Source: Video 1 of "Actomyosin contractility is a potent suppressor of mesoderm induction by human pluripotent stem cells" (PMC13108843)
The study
The authors work with human pluripotent stem cells, which grow as epithelial colonies, and push them towards mesoderm with CHIR99021 (CHIR), a GSK3β inhibitor that activates WNT signalling by stabilising β-catenin. They ask how actomyosin contractility relates to this change of fate.

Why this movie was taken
It follows wild-type human induced pluripotent stem cells (WT hiPSCs) live during CHIR treatment. Two conditions are side by side: left, CHIR plus the vehicle DMSO; right, CHIR plus Q-VD-OPH, a pan-caspase inhibitor used to block apoptotic cell death. Imaging is bright-field, with no fluorescent marker, so grey levels show only cell shape and optical contrast. The printed clock is in hh:mm and runs from 00:00 to 14:35 over 176 frames, which works out at about 5 min per frame. The paper does not say exactly how 00:00 relates to the moment CHIR was added. Scale bar 20 µm.

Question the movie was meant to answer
How do the colony and its cells behave during CHIR treatment, and does blocking caspases make any difference?

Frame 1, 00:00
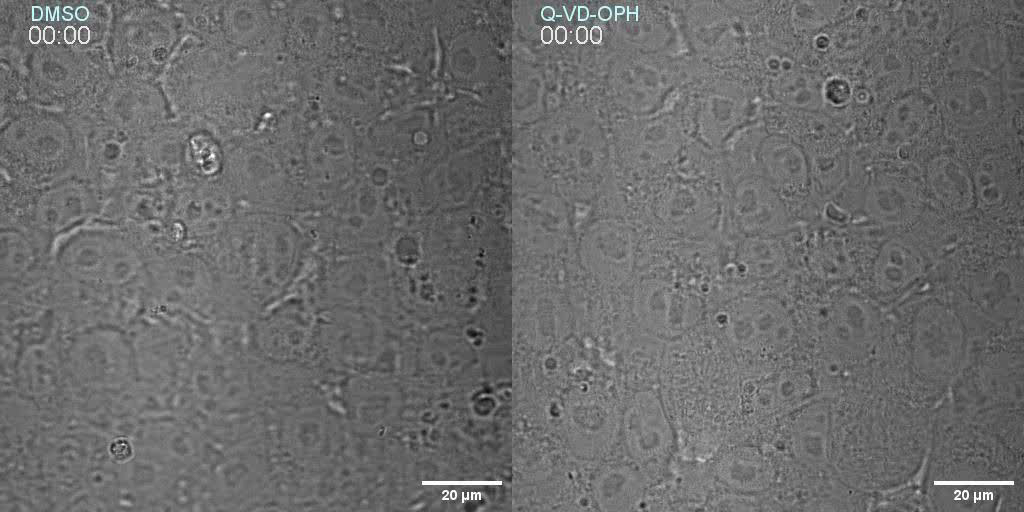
Human pluripotent stem cells grow as a cohesive epithelial sheet, with E-cadherin junctions coupling neighbours and actomyosin beneath those junctions setting the tension between them. β-catenin links the two halves of this experiment, because it supports cadherin adhesion at the membrane and, once CHIR stops GSK3β from marking it for destruction, it also drives WNT target genes that promote mesoderm fate. Pluripotent cells are also known to sit close to the threshold for apoptosis. Executioner caspases can themselves raise contractility by cleaving ROCK1, so blocking them with Q-VD-OPH asks whether any later change in the colony depends on apoptosis.

At the start, both colonies are continuous, flat sheets. Their cells lie so thin and closely apposed that most borders barely show, while large round nuclei with prominent nucleoli, typical of pluripotent cells, are easy to see. Short, high-contrast ridges along some borders are probably overlapping or raised cell edges, or narrow clefts. In DMSO, a compact, granular, refractile body about 10 µm long and smaller fragments nearby are probably remains of dying or extruded cells. Q-VD-OPH also has a few rounded bodies, possibly from earlier deaths, so one frame cannot compare death rates. Nor does morphology alone reveal cell fate.

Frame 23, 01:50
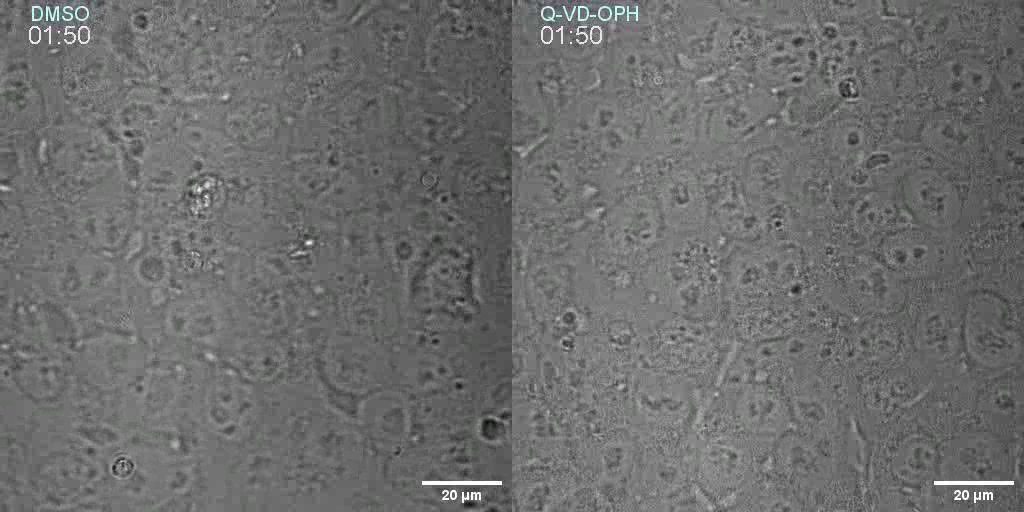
Both epithelia are already on the move, although no gap opens. In Q-VD-OPH, one side of the field is drawn about 9-10 µm toward the other, which shifts only about 3 µm, so the sheet between them is compacting. Stage drift cannot produce such a gradient; inward pulling by the sheet, crawling or crowding could. In DMSO the sheet shifts about 4-6 µm the opposite way, fairly evenly, so drift remains possible there. Whether CHIR causes this cannot be judged without an untreated colony.

Cells also keep adjusting their contacts. In DMSO, most of the border ridges seen at the start flatten within about 20-35 min, and others form elsewhere; in Q-VD-OPH they come and go, though one long ridge persists from about 00:35. This turnover fits overlapping cell edges sliding and re-seating better than stable clefts.

The refractile body in DMSO becomes looser, as expected of remains carried on the sheet, and no new death is clear. Toward the other side of that field, a granular patch about 15 µm across gains a sharp outline by 01:50, perhaps a cell starting to contract. In both conditions nucleoli change from one or two compact bodies to irregular clusters by about 01:20 and stay so, perhaps a shared response, though focus could contribute. Caspase inhibition has no evident effect yet.

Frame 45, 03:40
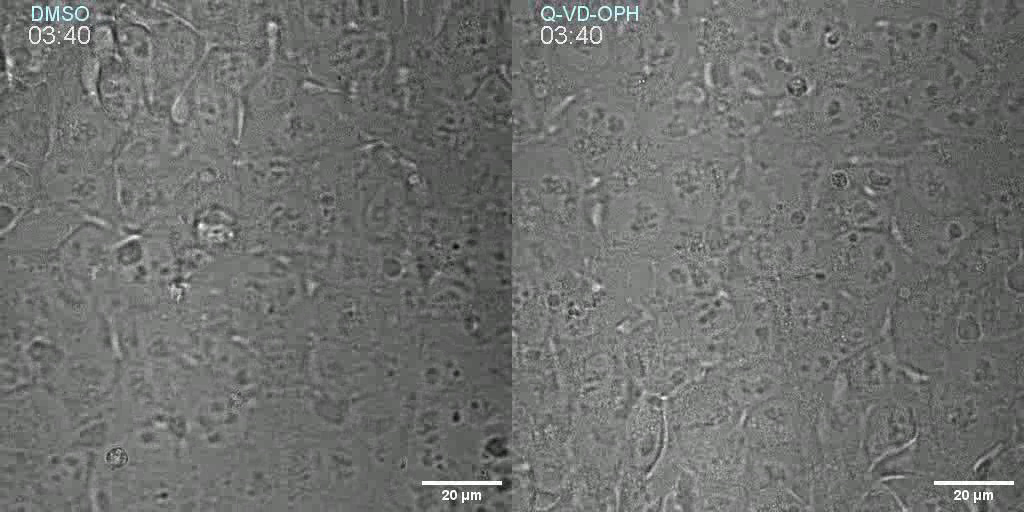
Both sheets are being compacted from one side, and their borders reshape there first. In DMSO, the faster side moves about 6-9 µm toward the rest of the sheet and the opposite side only about 1 µm; in Q-VD-OPH the figures are about 6 and 1-2 µm, in the opposite direction. On these faster sides the small, scattered ridges give way to clusters of longer ones. In DMSO this starts at about 02:45-03:05, and by 03:40 ridges curve around whole cells, one ending in a teardrop about 4 µm wide. In Q-VD-OPH, ridges up to about 20 µm long, some branching as if at three-cell corners, appear from about 03:05.

That coincidence suggests that cells drawn inward crowd, thicken and lift their edges, whether actomyosin tension or crawling does the pulling. Protrusions overlapping neighbours would look similar. No open gaps appear. Because both conditions change, this early remodelling probably does not need caspase activity.

The outlined granular patch in DMSO fades by about 03:05-03:20 without visible rounding or fragmentation, so my suggestion that it was a contracting cell is not supported. The older refractile remains briefly become rounder, then loosen again.

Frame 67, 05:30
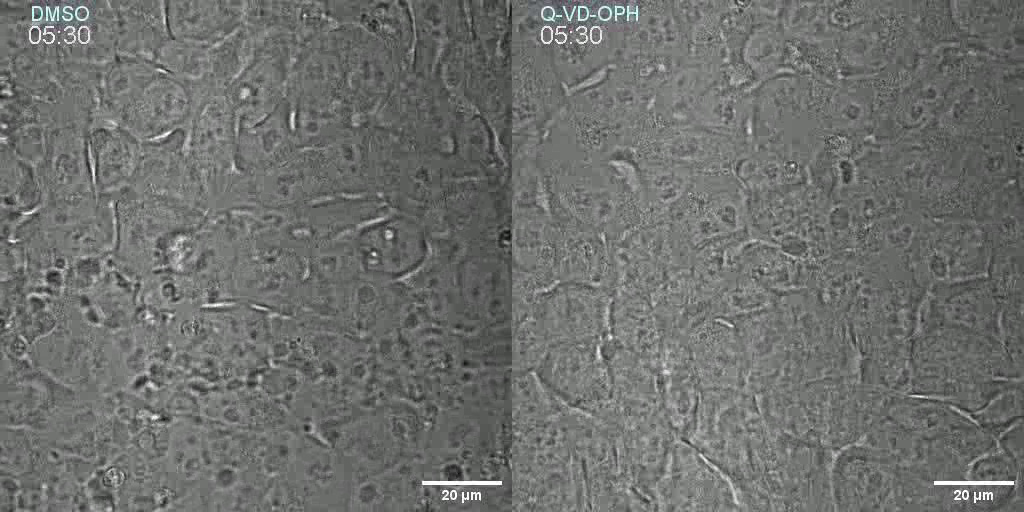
Both sheets now compact faster and remodel their borders almost throughout, so the process that began in local clusters has become shared by most of the epithelium. In Q-VD-OPH one side moves about 12 µm inward and the other about 3 µm, while ridges spread from the faster side into a loose network, some about 20 µm long and meeting at cell corners. In DMSO the sheet moves about 7-12 µm, and ridges frame whole cells. Individual ridges still shift or vanish within 15-20 min, so the contacts remain dynamic and no gap opens. Sheet-wide tension with crowding could explain this, and its strength under caspase inhibition supports caspase independence.

A difference may be emerging. In DMSO, dark round bodies of roughly 2-5 µm appear at one edge by 04:35 and cluster there by 04:55, which could suggest a fragmenting cell. By 05:05-05:30, however, similar bodies follow cell borders in a band across the sheet, so one dying cell cannot account for them; shed blebs, vesicles, debris or small fluid-filled spaces are alternatives. Q-VD-OPH shows few. Elsewhere in DMSO, a cell with curved borders surrounds small bright inclusions from about 04:15, possibly engulfed debris or material lying on top.

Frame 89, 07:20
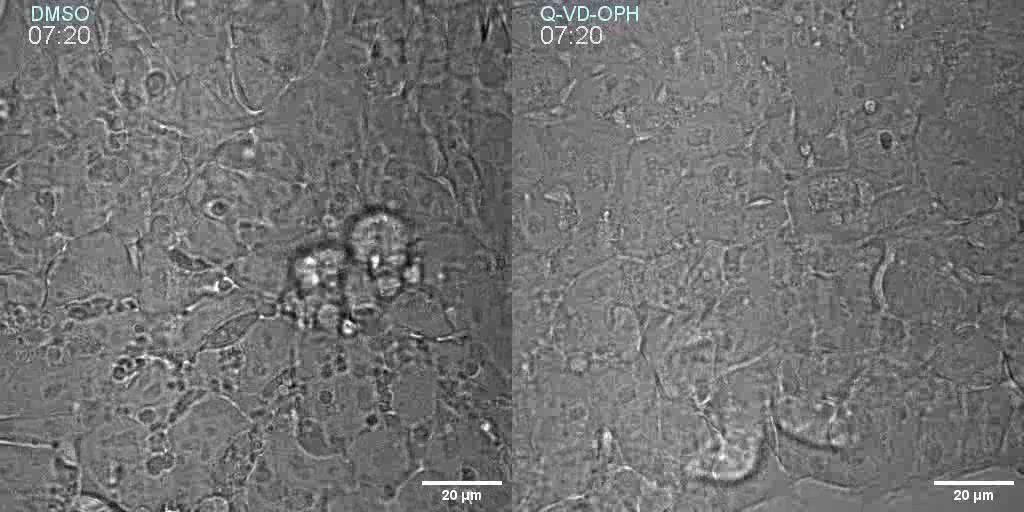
Cell death now separates the two conditions. In DMSO, two cells at the edge of the field rise and round up from about 05:45 and turn refractile by 06:20, perhaps the first deaths, although they are only partly in view. Deeper in the sheet, a raised granular oval about 14 µm long appears between 06:30 and 06:35 where the sheet had been flat, and a neighbour rounds up between 06:50 and 07:00. Both bleb from about 07:10 and break into refractile lobes by 07:20. This rapid sequence is typical of apoptosis, in which caspase-cleaved ROCK1 is known to drive forceful contraction and blebbing [PMC8087448]. A local trigger or mechanical coupling could explain why neighbours die almost together.

In Q-VD-OPH, a smooth, cell-free-looking area enters the field beside the sheet from about 06:15-06:20. A thick, raised cell borders it by 06:35, and two do by 07:15-07:20, without fragmenting. The sheet has been moving away from that side since early on, so its outer edge, or the rim of a hole, has probably been pulled into view; this retraction apparently does not require caspases.

The dark bodies along DMSO borders enlarge, some into lens shapes about 8 µm long between cells. They may be fluid-filled spaces opening as contacts loosen, or engulfed or shed material.

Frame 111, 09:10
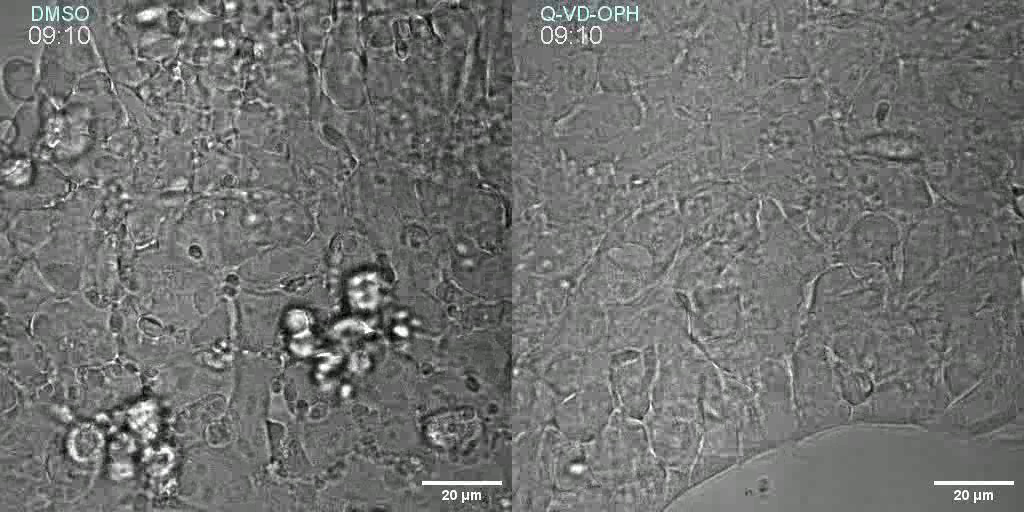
Both colonies are drawn in faster, while apoptosis spreads only in DMSO. In Q-VD-OPH the margin becomes a smooth arc that retreats roughly 10-15 µm, mostly before 08:35, and a dark body deep in the sheet shifts the same way by about half as much. Such graded movement fits junction-transmitted tension, with an actomyosin cable perhaps smoothing the edge. The raised edge cells flatten by 07:40-07:55, so they were not permanently contracted. One inner granular cell rounds by 08:10-08:15 with a dark band across its middle, becomes a compact body about 10 µm wide beside a crescent by 08:25, then flattens into a spindle without fragmenting. Mitosis could look like this, although no two daughters are clear; an aborted death or simple shape change would too.

In DMSO the dying pair breaks into compact refractile bodies and is carried about 12 µm, away from a side where smooth background appears at a corner by about 08:15-08:20. Cells near that side look thicker and crowded. A second site fragments from 08:15 and a third, at the field's edge, between 08:05 and 08:30. Cells beside the bare corner put out large clear blebs by 08:45-08:55 and round into refractile lobes by 08:55. Deaths at separate sites argue against one purely local trigger.

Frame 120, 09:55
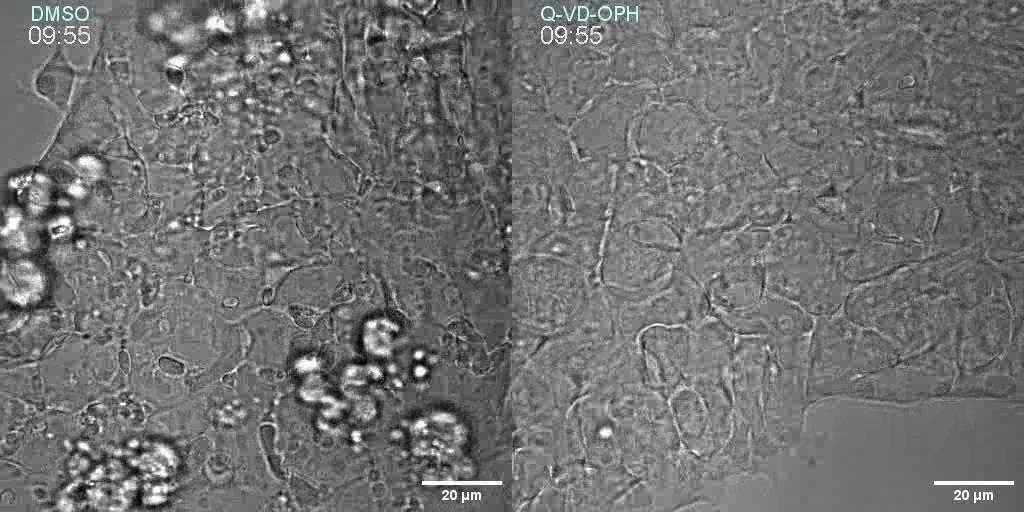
Apoptosis is now running through several DMSO cells in close succession. One flat granular cell contracts to a raised sphere about 16 µm wide within 5 min, by 09:15, blebs from its rim by 09:25, and is a multilobed mass by 09:55. At the bare corner the dying cells, already refractile, resolve into several large lobes by 09:30, and a rounded cell in the older death cluster also fragments. Surrounding cells stay spread, so death remains selective.

That corner opens into clear bare substrate, bounded by a stretched edge cell and a taut, thin process, as expected of a sheet pulling inward. Most of the field shifts about 10-12 µm away from it, though stage drift could contribute.

With Q-VD-OPH, I see no fragmentation, and the earlier spindle remains intact. Material near the margin moves about 8 µm, both inward and along the edge, and deeper material about 5 µm, a gradient that drift alone cannot produce and that supports caspase-independent retraction. The smooth arc becomes a stepped notch as one flank apparently spreads thinly, so an evenly contracting actomyosin cable no longer explains the margin alone.

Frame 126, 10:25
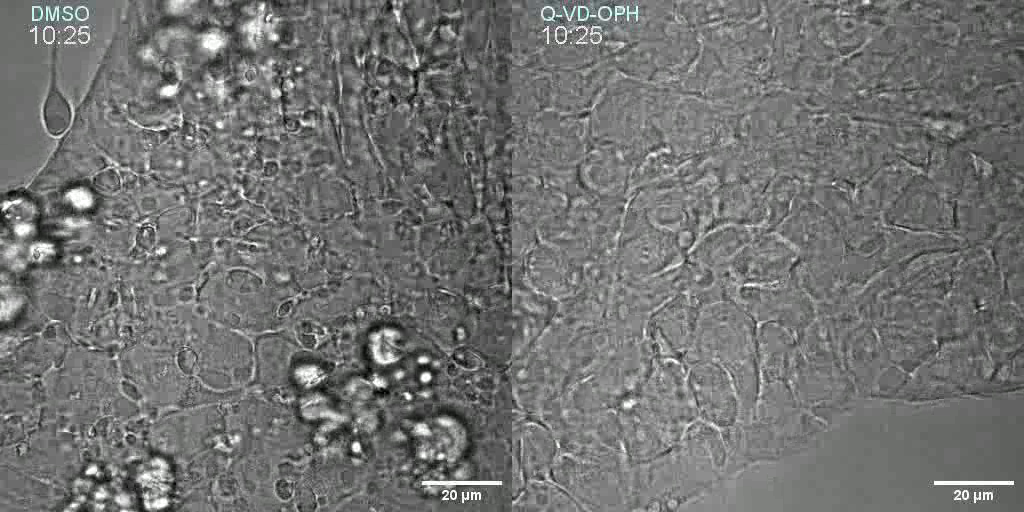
Both sheets are still being pulled inward, but the DMSO wave of apoptosis pauses: no new cell clearly starts to fragment, and the existing corpses keep their lobes. At the bare corner, the stretched edge cell gives up its broad attachments by about 10:10-10:15. It narrows to a smooth teardrop about 7 µm wide, held by a long tether, probably a retraction fibre. It does not bleb, so this looks like de-adhesion under tension, and the sheet margin beside it becomes straight. The edge cell and nearby corpses move about 6-8 µm, against about 3 µm for the more distant cluster.

With Q-VD-OPH, cells still do not fragment. Cells near the margin move about 5-8 µm both inward and along the edge, while deeper material moves only about 3 µm, mainly along it. Uniform stage drift cannot explain such unequal movement in either sheet. The notch smooths into a slanting margin as one flank pulls back, so edge tension, perhaps through an actomyosin cable, becomes plausible again.

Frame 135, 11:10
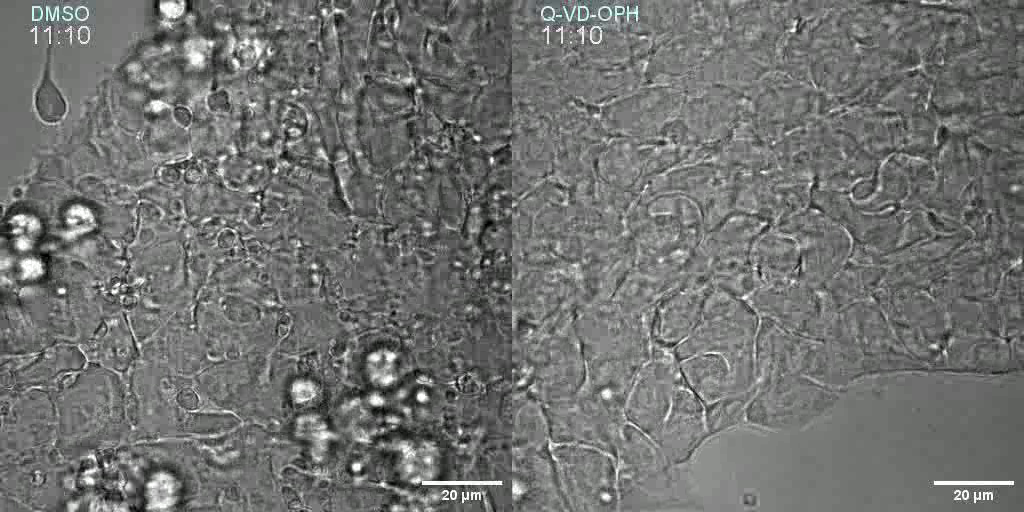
The DMSO epithelium now separates from the edge cell it had been pulling on. The margin fluctuates beside the teardrop, briefly spreading around it at about 10:40 and still touching it through a short process at 11:00, then draws back roughly 8-10 µm by 11:10. The teardrop stays on its tether while the sheet and most corpses move about 4-6 µm away from the gap, so stage drift alone cannot explain the separation. Junctional coupling was probably lost there, and the cell does not bleb. No further cell clearly begins to fragment, so the apoptotic pause continues.

With Q-VD-OPH, retraction also proceeds without fragmentation. One flank of the margin pulls back up to about 10 µm and the other about 4 µm, leaving shallow scallops, as expected when tension bows the edge between anchored points. Many inner ridges become longer and curl around cells; taut junctions should straighten, so crowding or overlapping edges probably contribute.

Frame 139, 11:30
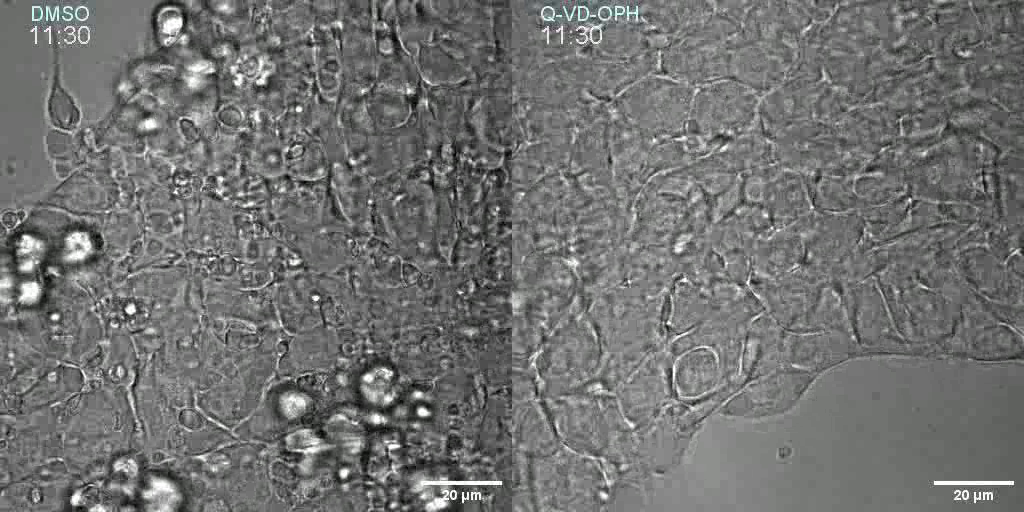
The DMSO margin now contracts strongly enough to bulge, and its contact with the tethered cell becomes uncertain. The margin straightens by 11:25, with only fine strands toward the teardrop, while small round blebs gather farther along from about 11:20. By 11:30 several thin, rounded lobes, together about 13 µm long, swell from the straight edge up to the teardrop, which lies some 3-4 µm closer, still on its tether. Their scalloped outlines look more like pressure-driven blebs than a spreading lamella, so they need not mean renewed adhesion. The sheet's corpses shift about 4-7 µm away from the gap, mostly by 11:25. None of its spread cells clearly begins to fragment.

With Q-VD-OPH, one part of the margin spreads as a smooth, thin lobe about 20 µm wide while the adjoining flank draws back roughly 3 µm and flattens. Protrusion and contraction therefore act side by side along the edge. Just behind the lobe, a curved border closes into a smooth ring about 12 µm across by 11:20. It could be a cell rounding, perhaps for mitosis, or neighbours wrapping around one; it does not bleb. The tightest inner curl opens out, as expected if crowded edges re-seat.

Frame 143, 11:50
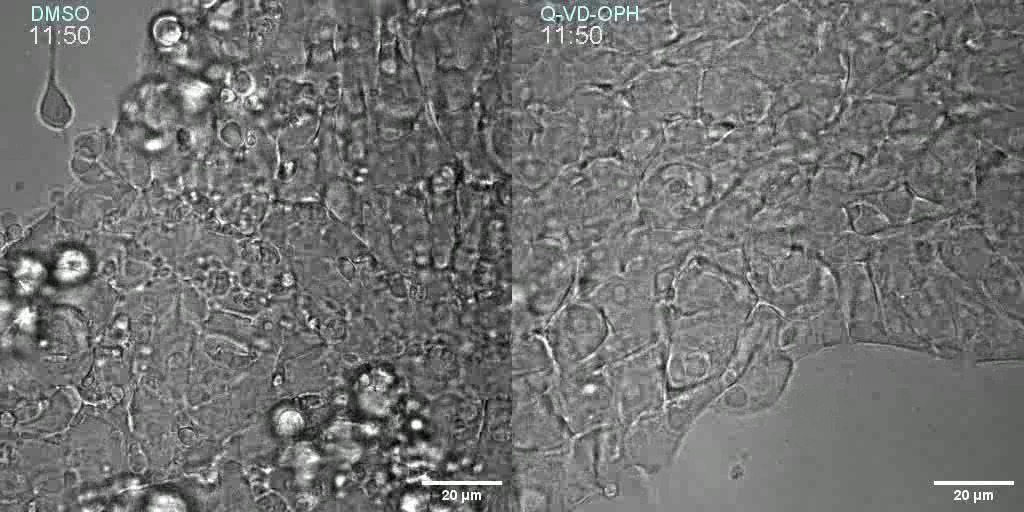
Strong cortical contraction continues at the DMSO margin, where the lobes beside the tethered cell no longer reach it. By 11:35 they are distinct, smooth, clear blebs about 6-9 µm wide bulging past the taut edge, with a smaller cluster farther along. The larger blebs change between frames and become broad, flattened lobes by 11:50. Internal pressure from actomyosin probably inflates them. They could be early apoptosis, but the cell beneath has not yet become refractile or fragmented. The teardrop stays intact while several corpses shift about 4-5 µm away from the gap.

In Q-VD-OPH, the marginal lobe draws in from one side by about 10-12 µm and becomes a compact bulge, with a long raised cell edge behind it. The smooth ring narrows to roughly 10 µm from about 11:40 and its outline becomes incomplete, without division, which weakens mitotic rounding and favours transient border folding. No cell fragments, so contraction still proceeds without visible apoptosis.

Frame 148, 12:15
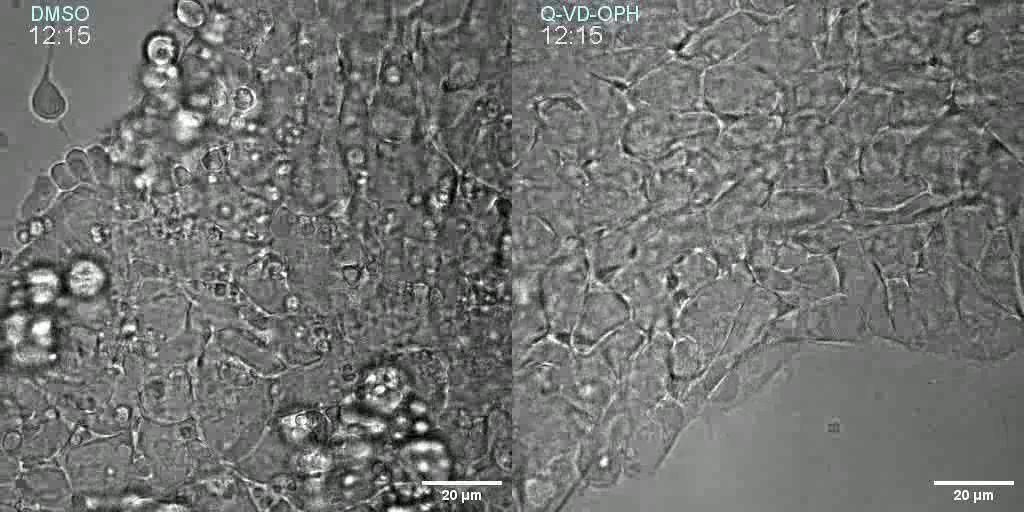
Cortical contraction persists along the DMSO margin, where blebs multiply without the sheet edge breaking up. The two marginal clusters become a nearly continuous chain of clear, rounded lobes about 5-8 µm wide by 12:05, and a sharp taut border marks their bases. The lobes shift and merge, and those farther along flatten by 12:15. The cell beneath stays flat and non-refractile after some 40 min of blebbing, whereas earlier dying cells rounded first, so pressure-driven blebbing of living cells is now likelier than early apoptosis. Corpses move about 4-5 µm away from the gap while the teardrop does not follow. The large corpse beside the margin loses its rounded outline, probably disintegrating, though defocus could contribute.

With Q-VD-OPH, the compact bulge collapses from about 12:00, leaving a slanting margin with low, smooth lobes. If these are blebs, such contraction does not need caspases. Behind it, borders redraw as cells shuffle, and no cell clearly fragments.

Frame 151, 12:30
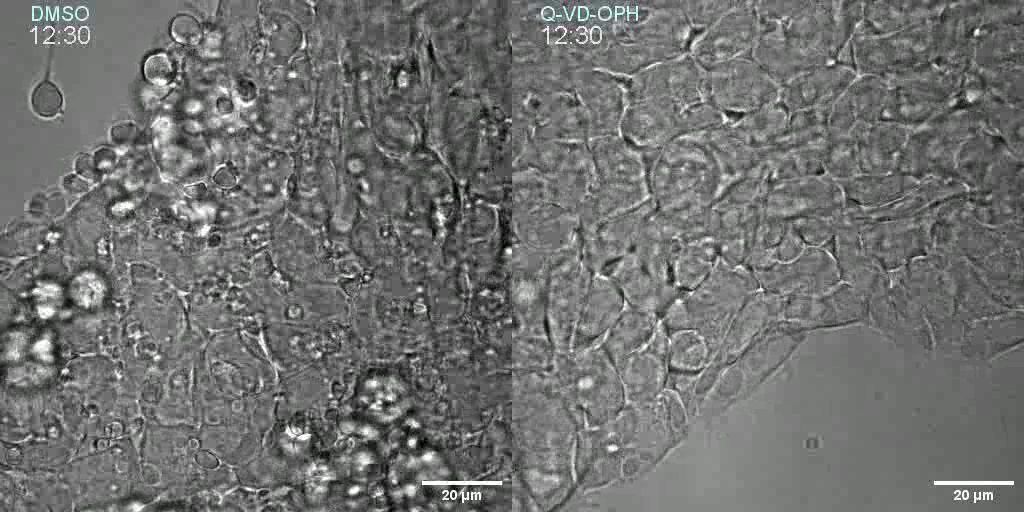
The cell cortex stays highly active at the DMSO margin, where the continuous chain of lobes resolves by 12:30 into rounder, more separate blebs about 5-6 µm wide, several with nearly complete outlines. Their bases may be constricting, but I cannot see whether any detach. The cell beneath remains flat, still favouring nonlethal blebbing. Just behind it, however, tall refractile lobes swell and rearrange by 12:25, then give way within 5 min to an elongated, sharply outlined mass. Passive disintegration of the old corpse explains this poorly, so a neighbour may have entered apoptosis, ending the pause, though its parent cell is unclear. The tethered cell rounds slightly and nearly loses its short process toward the sheet, while a nearby corpse moves about 3 µm away from the gap.

With Q-VD-OPH, part of the margin retreats about 4-5 µm into a pointed cusp between an arc and low lobes, as uneven tension could produce. Inner borders round some cells' outlines, but none fragments.

